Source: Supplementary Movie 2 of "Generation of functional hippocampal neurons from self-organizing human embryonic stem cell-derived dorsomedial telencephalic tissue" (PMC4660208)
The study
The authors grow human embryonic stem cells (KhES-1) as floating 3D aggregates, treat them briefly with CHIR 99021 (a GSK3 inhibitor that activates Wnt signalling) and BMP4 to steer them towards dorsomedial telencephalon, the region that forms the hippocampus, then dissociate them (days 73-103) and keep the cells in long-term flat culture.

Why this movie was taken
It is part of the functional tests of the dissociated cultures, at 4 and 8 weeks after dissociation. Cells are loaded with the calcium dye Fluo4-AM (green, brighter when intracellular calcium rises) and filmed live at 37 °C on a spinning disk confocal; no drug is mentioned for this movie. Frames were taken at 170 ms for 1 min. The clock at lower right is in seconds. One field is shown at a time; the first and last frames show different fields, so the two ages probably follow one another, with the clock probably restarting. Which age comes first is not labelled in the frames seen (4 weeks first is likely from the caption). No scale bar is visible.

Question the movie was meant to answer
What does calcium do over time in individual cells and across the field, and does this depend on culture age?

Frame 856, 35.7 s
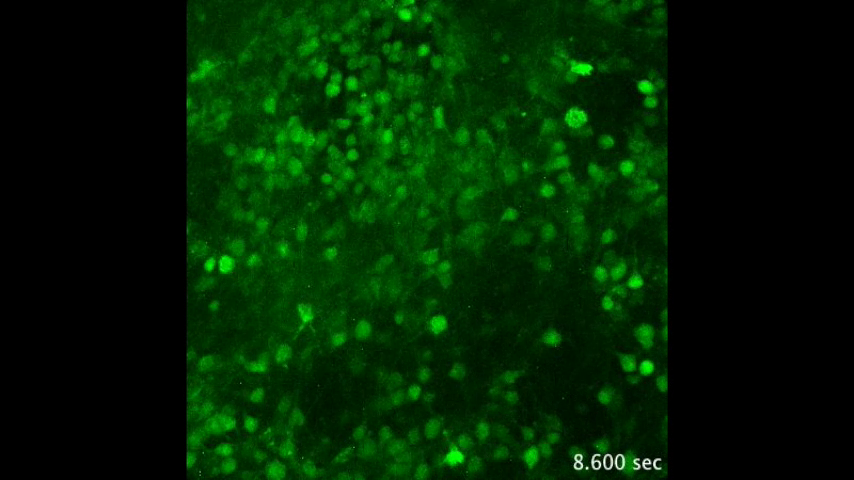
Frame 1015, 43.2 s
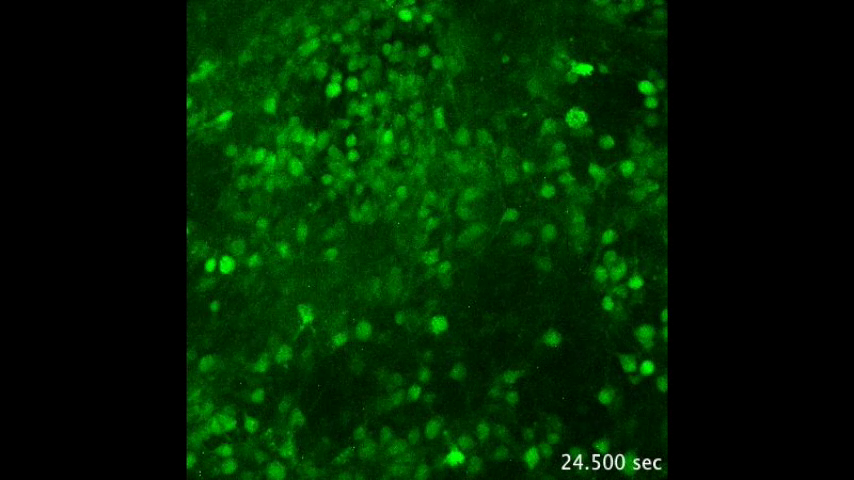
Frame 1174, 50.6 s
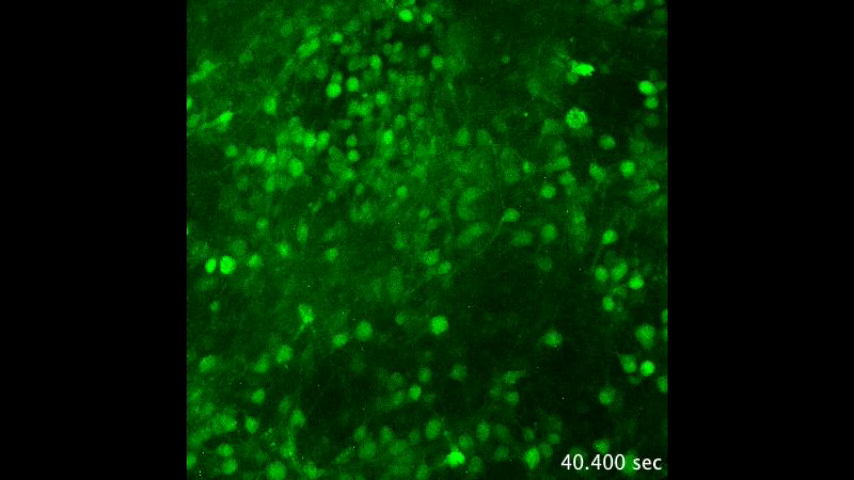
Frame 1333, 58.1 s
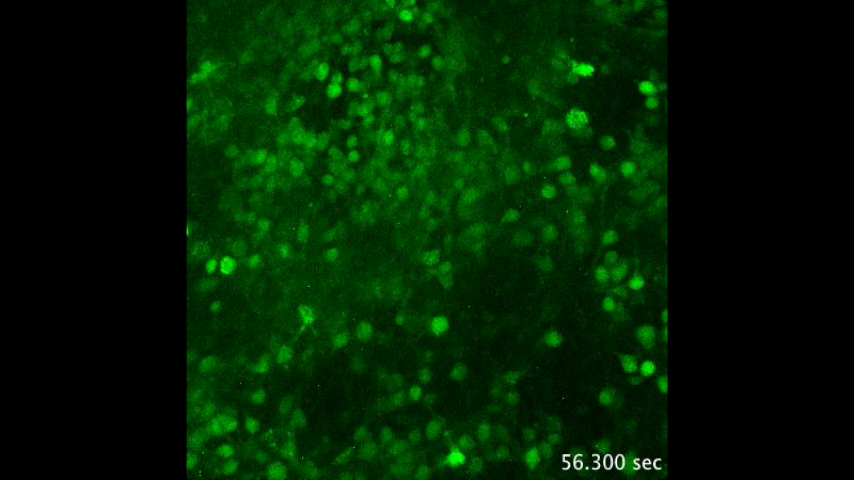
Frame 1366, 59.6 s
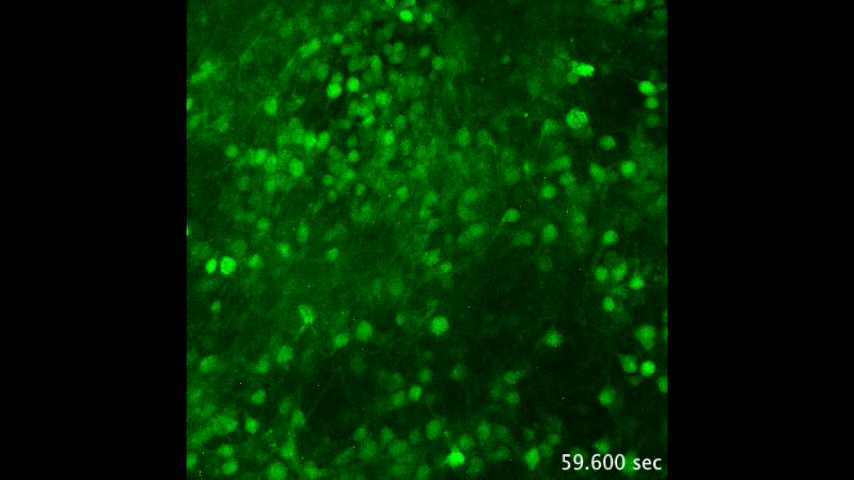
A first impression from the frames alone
One neuron tunes in and out of a network rhythm that does not stop. Seen: this soma barely ripples with bursts at clock 9-16 s, follows most bursts with large swings at 17.0-31 s, ignores five bursts at about 32-37 s, follows again at 38.9-54 s, then returns to rest while the network goes on bursting. The input rhythm looks similar throughout, so input timing alone does not decide whether the cell takes part. Inference: it may switch between two membrane states (persistent inward current, slow K+ or Ca2+-activated conductance), or a local inhibitory or excitatory input may be gated. The two bright episodes last about 14 and 15 s, which hints at a built-in timer, though n=2. This is the clearest single-cell behaviour the background does not explain.

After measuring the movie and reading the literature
Neurons join and leave a steady network rhythm
In one 8-week dish of human stem-cell-derived hippocampal neurons that brighten together about every 1.4 seconds, 10 of 225 measured cell bodies, including the reported one, followed the beat for several seconds and then fell silent for several more while the beat went on.

What drives this switching is untested: no blocker or electrode was used on these cells, and there is one 8-week field, filmed for one minute.

What is seen is clear. The 8-week field brightens together about every 1.4 s throughout. The reported neuron, a soma with a tapering process at upper left, follows that beat at about 1-8, 17-31 and 39-54 s and is dark between. Surrounding light ripples through it even at rest; once subtracted, its beat-locked ripple is 20.1 grey levels when on and 0.2 when off. Its level falls in two separate groups and does not depend on network burst size. The switching light is one soma with its process, although a dim steady neighbour touches it.

It is not alone. Fifteen of 225 somata are two-level by strict criteria; spectrum-matched surrogates almost never pass. Ten of the fifteen follow the beat when on and little or not at all when off. Five show long episodes without detectable beat-following, so the claim covers ten, perhaps nine, because two adjacent ones may be one cell. Run lengths are mostly 4-15 s and show no timer.

The fifteen keep largely separate schedules, though the 100 slowest cells share a weak common component, r 0.025. Cells tend to switch on just after a network peak, which holds with one value per cell (R 0.62, p 0.007, n=13), but only 46 of 305 off-state bursts were followed by a switch. So a burst seems to help open the gate without being enough. In the 4-week field, 13-16 of 275 cells have long episodes without fast synchrony, but their slow states are partly shared, r 0.055-0.079, and it is a different culture.

I infer a slow UP/DOWN-like gate in the cell, at 0.5; a private inhibitory or excitatory input is the main rival, at 0.35.

The paper plots such traces in Fig. 5f (2-4) without comment, and the striped raster in Supplementary Fig. 5e does not show the switching. The nearest known result is intrinsic, mostly uncorrelated UP/DOWN switching in rat CA3, at 0.4-1 Hz. Human stem-cell neurons also skip network events. What remains new is modest: participation lasting many beats of an ongoing rhythm. Ten-minute films, block of fast synapses and patching a switching cell would decide.

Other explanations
1) Gated private input (an inhibitory cell or a small excitatory clique): calcium light cannot separate it from a membrane state. Neighbours do not switch together in wider sets (r 0.02 near and far), but the six strict pairs under 60 px are too few and mixed (0.95, 0.40, 0.19, 0.14, -0.09, -0.53). 0.35. 2) Mat light or network amplitude: refuted for the target (off ripple 0.2; rho 0.20). 0.03. 3) Second overlapping cell: a neighbour overlaps the edge, but the switching light is one soma with its process. 0.03. 4) Motion, focus or aliasing: other cells in the same frames switch at other times and shift is ~1 px. 0.02. 5) Glial or unhealthy-cell calcium: process shape and beat-locked swings argue against it for the target and the locked cells; it stays open for the 5 unlocked cells, and there is no marker. 0.07.

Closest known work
Nearest: PMC2082078 (opened): rat hippocampal CA3 neurons make bistable UP/DOWN oscillations that survive fast synaptic block, are shaped by the network and are uncorrelated in ~80% of cell pairs, also seen by calcium imaging. Left as new: states of ~4-15 s rather than 0.4-1 Hz, in human cultures, spanning many beats of an ongoing population rhythm. PMC5845705 (opened): human stem-cell networks, where participating neurons skip some network events; events there are 18-49 s apart, and multi-burst states are not described in the passages read. PMC6739638 (opened): same culture approach from cerebral organoids, synchronized and individual activity, no switching in the passages read. PMC6129845 (opened): preBotzinger cells fire irregularly from cycle to cycle. PMC5955878 (opened): seizure participation changes between seizures. PMC5802926 (opened): whole-network superbursts of tens of seconds, not single-cell episodes.

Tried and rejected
Common 14-15 s timer: durations vary and regularity does not beat the null. First loose detector (103 of 225 cells) gave pair r 0.10 and on-count SD 16.4 against null 4.6; it used undetrended traces and included fast followers, so I set it aside; after detrending the 100 slowest cells still give r 0.025, slightly above null. All 15 two-level cells follow the beat: false, 10 of 15. Fully independent slow states at 4 weeks: false, r 0.055-0.079. Memory between runs: none. Network burst size depends on how many switching cells are on: rho 0.16, p 0.31. Movie 1 as a TTX test: uninformative.

